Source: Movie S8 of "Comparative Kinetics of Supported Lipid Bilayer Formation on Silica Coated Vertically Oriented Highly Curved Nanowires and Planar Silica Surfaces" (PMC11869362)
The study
A cell-free system. The authors flow POPC lipid vesicles (mean diameter about 118 nm) through microfluidic channels over silica-coated silicon nanowires or flat silica glass, and compare how the vesicles behave on the two surfaces.

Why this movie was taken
It is the flat-glass control, imaged by TIRF microscopy, which lights only the region close to the glass. Vesicles containing 1% Cy5-DOPE, a fluorescent lipid, were first adsorbed at low coverage (below 1 per square µm). From t = 0, only unlabelled vesicles were delivered, continuously. White signal is Cy5; unlabelled vesicles are invisible. Single panel, 332 frames, 1 s per frame according to the figure legend, with no printed clock; whether the first frame is exactly t = 0 is not stated. Scale bar 10 µm.

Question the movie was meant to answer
How does the Cy5 signal from the labelled vesicles change over time and across the field as unlabelled vesicles are added?

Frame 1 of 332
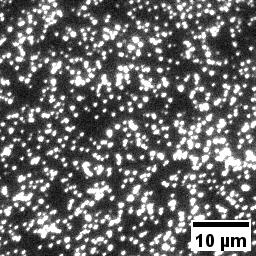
Each bright spot is POPC vesicles stuck to silica glass, closed lipid shells about 118 nm across that carry 1% Cy5-DOPE in their membranes. There are no proteins here, so adhesion has to do the work. Contact with the glass flattens a vesicle and strains its membrane, and in other studies of POPC on silica, adsorbed vesicles rupture once crowding by neighbours adds to that strain. The patches then spread, expose active edges that break open adjacent vesicles, and merge into a continuous fluid bilayer.

The experiment now supplies unlabelled vesicles, which cannot be seen. Labelled vesicles therefore act as reporters: an intact one should hold its Cy5 in a compact spot, whereas rupture or fusion with a surrounding bilayer would let the dye lipid diffuse away in the plane of the membrane.

At this point the labelled vesicles appear mostly intact and isolated. Cy5 is confined to discrete, diffraction-limited spots, several hundred over roughly 46 µm of glass, consistent with the stated coverage below 1 per µm². The dark gaps between them show no sign of a labelled bilayer. Larger bright patches are probably close neighbours that optics cannot separate, or aggregates, and brightness differences probably reflect vesicle size, though saturation limits that reading. One frame cannot show whether the vesicles are immobile.

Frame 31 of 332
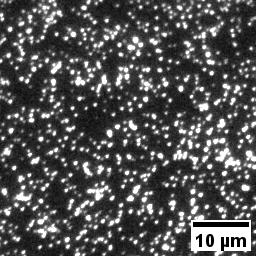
The labelled vesicles stay stuck and compact through these first 30 s. Virtually every one that can be followed (over 99%) is still detectable, and the constellation has not shifted, which answers the earlier question about mobility: adhesion to silica holds these vesicles immobile, and the incoming flow does not move them.

The Cy5 signal of the field falls by about a quarter, and some crowded patches resolve into separate spots, which supports close neighbours rather than large aggregates. Photobleaching is the likely cause. Vesicles dim enough to escape saturation often fade in small abrupt drops with plateaus between, as expected when dyes bleach one by one, and they keep part of their signal each time.

Unlabelled vesicles are presumably filling the dark gaps unseen. A vesicle rupturing alone would leave a patch only about 0.24 µm across, still a spot here, so compact spots do not prove that every shell is closed. They do show that the reporters have not joined a wider fluid bilayer into which their dye could spread.

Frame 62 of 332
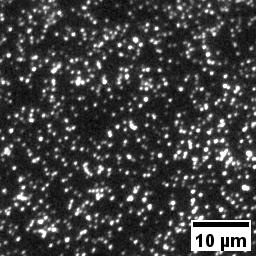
The labelled vesicles go on fading in place, and their unevenness now looks like dyes bleaching at random rather than vesicles opening. A typical vesicle holds a steady level, drops abruptly, then holds a lower level, so neighbours that started equally bright diverge. About 96% of the vesicles that can be followed are still detectable, and none has moved.

The size of the losses separates the explanations. Detachment, or opening into an unlabelled bilayer, should take all of a vesicle's remaining dye at once. Instead each drop usually removes only part of it, and no isolated, clearly multi-dye vesicle vanishes in a single drop here. No ring of released dye appears around the drops either.

Steps this large mean that each vesicle carries few active dyes, far fewer than the thousand or so expected for 1% label in a 118 nm shell; the movie does not explain the difference. A vesicle down to its last dye could still rupture or leave without being told apart from bleaching. Most reporters remain unconnected to any continuous fluid bilayer.

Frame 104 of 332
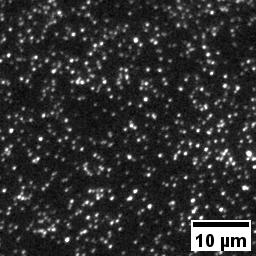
The labelled vesicles keep losing Cy5 vesicle by vesicle, with no collective switch to a fluid bilayer. The survivors hold their positions while the fraction still detectable falls from about 96% to 83%, scattered across the field, with no front and no spreading halo.

Photobleaching explains nearly all of this. Individual vesicles descend in steps separated by plateaus, and when only a few dyes remain in each, chance alone makes one vesicle stay bright while a similar neighbour drops sharply. That unevenness is therefore not evidence of rupture. Rare exceptions exist: about three of some 360 isolated vesicles lose a clearly multi-dye signal completely within a second or two, which rupture into unlabelled membrane or detachment could explain, as could several dyes bleaching close together.

Unlabelled vesicles are presumably still adding to the crowding unseen, but the reporters show no sign of it yet. Their compact, fixed signals mean that dye has not begun to spread into shared membrane over any visible area.

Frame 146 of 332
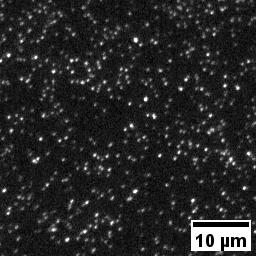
The labelled vesicles are still immobile, separate reporters, now thinned by continued dye loss: about 68% of those that can be followed remain detectable, against 83% at the start of this interval. The loss touches crowded patches and isolated vesicles alike, most visibly in the dense region above the scale bar, which was brightest at the outset.

Neighbours fade at different times because each has only a few active dyes left, and those bleach at random. Losses that look quick usually consist of several partial drops, and no isolated, clearly multi-dye vesicle disappears in one drop in this interval. Staggered fading therefore says little about which vesicles are mechanically weaker. Rupture or detachment of a vesicle down to its last dye would still pass for bleaching.

The survivors hold their positions, firmly adhered to silica, and no halo or front appears. Crowding by unseen vesicles has probably increased, but any bilayer that has formed has not yet taken in the reporters over a visible area.

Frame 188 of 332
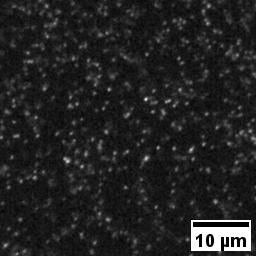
The lipid layer undergoes its collective transition here: adsorbed vesicles rupture and merge into a continuous fluid bilayer. At frame 148 a patch about 5 µm wide near the right edge dissolves into haze, and by frame 153 it is about 14 µm wide. Other patches open separately inside the field, in the lower middle by about frame 150, then at upper left and lower left, while vesicles between them keep their exact positions. Each patch grows by roughly 1 µm per second in radius until they meet, and the last vesicles to go lie above the centre at about frames 158 to 161. Converted area rises from about 9% at frame 152 to 92% at frame 160.

Several seeds with advancing borders fit a crowding threshold followed by active bilayer edges opening their neighbours, the sequence proposed for POPC on silica (PMC2680641); labelled tracers on glass elsewhere also convert in a wave (PMC8280725). The crowding itself is unseen.

The dye is redistributed, not lost: total Cy5 signal changes by only about 2%, so mass detachment is ruled out. Faint mobile spots then rearrange every second, each about as bright as one bleaching step, so many are probably single dye lipids. A few vesicles stay fixed, notably two above the centre about 7 µm apart, which keep most of their dye and have probably not fused.

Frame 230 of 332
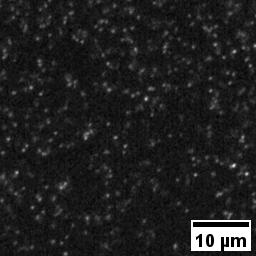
The lipid layer stays in its converted state: a fluid membrane in which Cy5 lipids keep mixing, with no second transition. Almost every faint spot is rearranged from one second to the next, and the fixed constellation of adhered vesicles does not return. Labelled lipids in POPC bilayers on glass have been measured at about 1.5 µm² per second (PMC8280725), enough to move a dye a few micrometres per frame, so individual paths cannot be followed here. Some streaks may trace one lipid's path during an exposure.

The visible dye lipids thin by about a fifth over these 42 s. Photobleaching probably removes them, while Cy5 lipids from outside the field may partly replace them.

The immobile spot above the centre loses signal between frames 188 and about 203, with flickering, then holds a steady lower level. A downward step followed by a plateau fits dyes bleaching inside a trapped, unfused vesicle, with passing dye lipids adding the brief flickers. A second fixed spot about 7 µm away behaves similarly, so this trapped vesicle is not the only one.

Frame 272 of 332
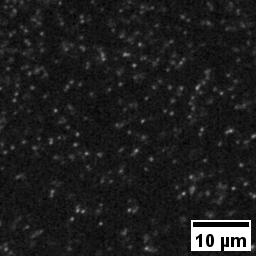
The lipid layer remains a fluid bilayer for these 42 s. Cy5 lipids rearrange into new spots, short arcs and chains from second to second, and none of these patterns lasts. Chains like the one right of centre could be the path of one lipid during an exposure, or several lipids close together by chance.

The dye lipids leave no gap of fixed outline: sparse areas shift or refill, so large uncovered holes are unlikely, though nanoscale defects would be invisible. Unlabelled vesicles are presumably still arriving, but nothing here suggests further remodelling.

The visible dye lipids thin by about another fifth, much as in the previous interval. Photobleaching probably drives this, and resupply from surrounding membrane, if present, does not balance it. The immobile spot above the centre flickers brighter near frames 235 to 243, probably as dye lipids pass over it, and returns to its plateau. At about frame 260 it drops abruptly to roughly half, a level close to one dye, and stays there to frame 272. That lasting step fits bleaching of a dye in the trapped vesicle. Its companion about 7 µm away holds a similar level throughout.

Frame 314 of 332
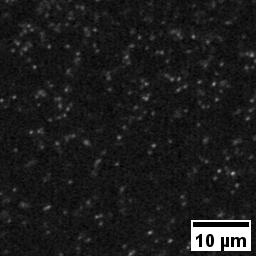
The lipid layer stays a fluid bilayer, and a pair of sites in the lower middle of the field now holds Cy5 in place repeatedly. Most dye lipids still rearrange from one second to the next. One site flickers at first near the level of one or two dyes, becomes the brightest point in view at about frame 288, several dyes' worth, and stays bright with dips until about frame 308. It goes nearly dark at frames 310 to 311 and flickers faintly again by frame 314. Its partner, about 3 µm away, holds roughly two dyes' worth for about 20 s, then goes dark at about frame 294.

Photobleaching cannot explain the brightening, and the incoming vesicles carry no dye. Several dye lipids therefore probably gather at a membrane defect, or enter a vesicle still joined to the bilayer, and leave again. Blinking of a single Cy5 could not reach this brightness. These sites differ from the two fixed spots above the centre, which keep a steady level near one dye, as trapped vesicles would.

Mobile dye thins by about 14% and remains sparsest in the lower half; bleaching with incomplete resupply is probable. No further collective transition appears.

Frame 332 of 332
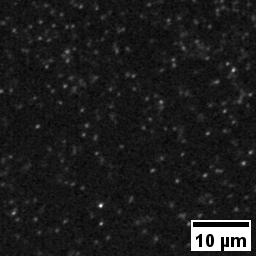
The lipid layer ends the movie as a fluid bilayer, with no further transition. Dye lipids take up new arrangements within 1 s, and their overall density changes little over these 18 s.

The paired sites in the lower middle keep capturing dye. One, dark at frames 317 to 324, is the brightest point in view at frame 326 and dimmer but still in place at frame 332, when its partner about 3 µm away is brightest. Such recurrence, at several dyes' brightness, favours repeated, reversible capture of Cy5 lipids at membrane defects or attached vesicles. The two fixed spots above the centre hold steady near one dye each, as expected of trapped vesicles.

Overall, labelled vesicles stayed compact and immobile for about 147 s, fading mainly as their few dyes bleached one by one. Patches then opened at several sites and spread at about 1 µm per second, and most of the field converted within about 8 s while its total Cy5 signal barely changed. That fits a crowding threshold followed by edge-driven rupture, although the unlabelled vesicles that would supply the crowding were never seen.

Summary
POPC vesicles stick to silica, which flattens and strains them. In other work, crowding past a critical coverage starts rupture, and the resulting bilayer edges open their neighbours (PMC2680641). At the start, several hundred labelled vesicles were compact, immobile Cy5 reporters. To about 147 s they kept their positions and faded in steps, as expected for a few dyes per vesicle bleaching one by one. About two thirds of those that could be followed were still detectable at frame 146. Only about 1% lost a clearly multi-dye signal all at once, so rupture or detachment of labelled vesicles was rare, though loss of a last dye cannot be assigned.

From about 148 s, patches inside the field dissolved into haze and grew at about 1 µm per second in radius. Converted area rose from about 9% to 92% between 152 and 160 s, while total Cy5 signal changed by only about 2%. Dye lipids then rearranged every second until 332 s, as expected for a fluid bilayer, and thinned gradually. Unlabelled vesicles probably supplied the crowding, but neither they nor the coverage was visible. A few sites kept or regained fixed Cy5 signal.

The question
The movie answers this clearly for the labelled lipid. Cy5 stays in fixed spots that fade stepwise and at random (frames 1 to 147). It then spreads into shared membrane, first near the right edge (frame 148), then in the lower middle, upper left and lower left, and last above the centre (about frames 158 to 161). Afterwards it is faint and mobile across the field (to frame 332), with no return of the fixed pattern, about a fifth fewer visible dye lipids every 40 s until the last minute or so, when the loss is smaller, and somewhat sparser dye in the lower half. The movie only partly answers why: it cannot measure the critical coverage or show the unlabelled vesicles, and it cannot tell whether the patches were already joined by unlabelled bilayer.

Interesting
First, separate patches convert within seconds of each other after almost 150 s of waiting, and each then spreads. A threshold coverage with several seeds and edge-driven growth fits well; tracers on glass elsewhere also convert in a wave (PMC8280725). I am confident of the timing and spread, less sure of the cause. Labelling incoming vesicles in a second colour, with faster imaging and varied vesicle supply, would test this.

Second, two kinds of fixed site remain. Two spots above the centre were vesicles at frame 1, outlast conversion and step down to about one dye each, so they are probably unfused vesicles. The paired sites in the lower middle flicker after conversion and repeatedly hold several dyes, so they may be defects or attached vesicles that capture dye lipids reversibly. Confidence is moderate. A vesicle-content dye and AFM could distinguish them.

Third, the staircase fading, and mobile spots about as bright as one step, suggest single dye lipids and only a few active dyes per vesicle, far below the thousand or so expected for 1% label. Confidence is good for the steps, low for the reason. A measurement of dyes per vesicle, and a no-flow control at the same exposure, would test this.

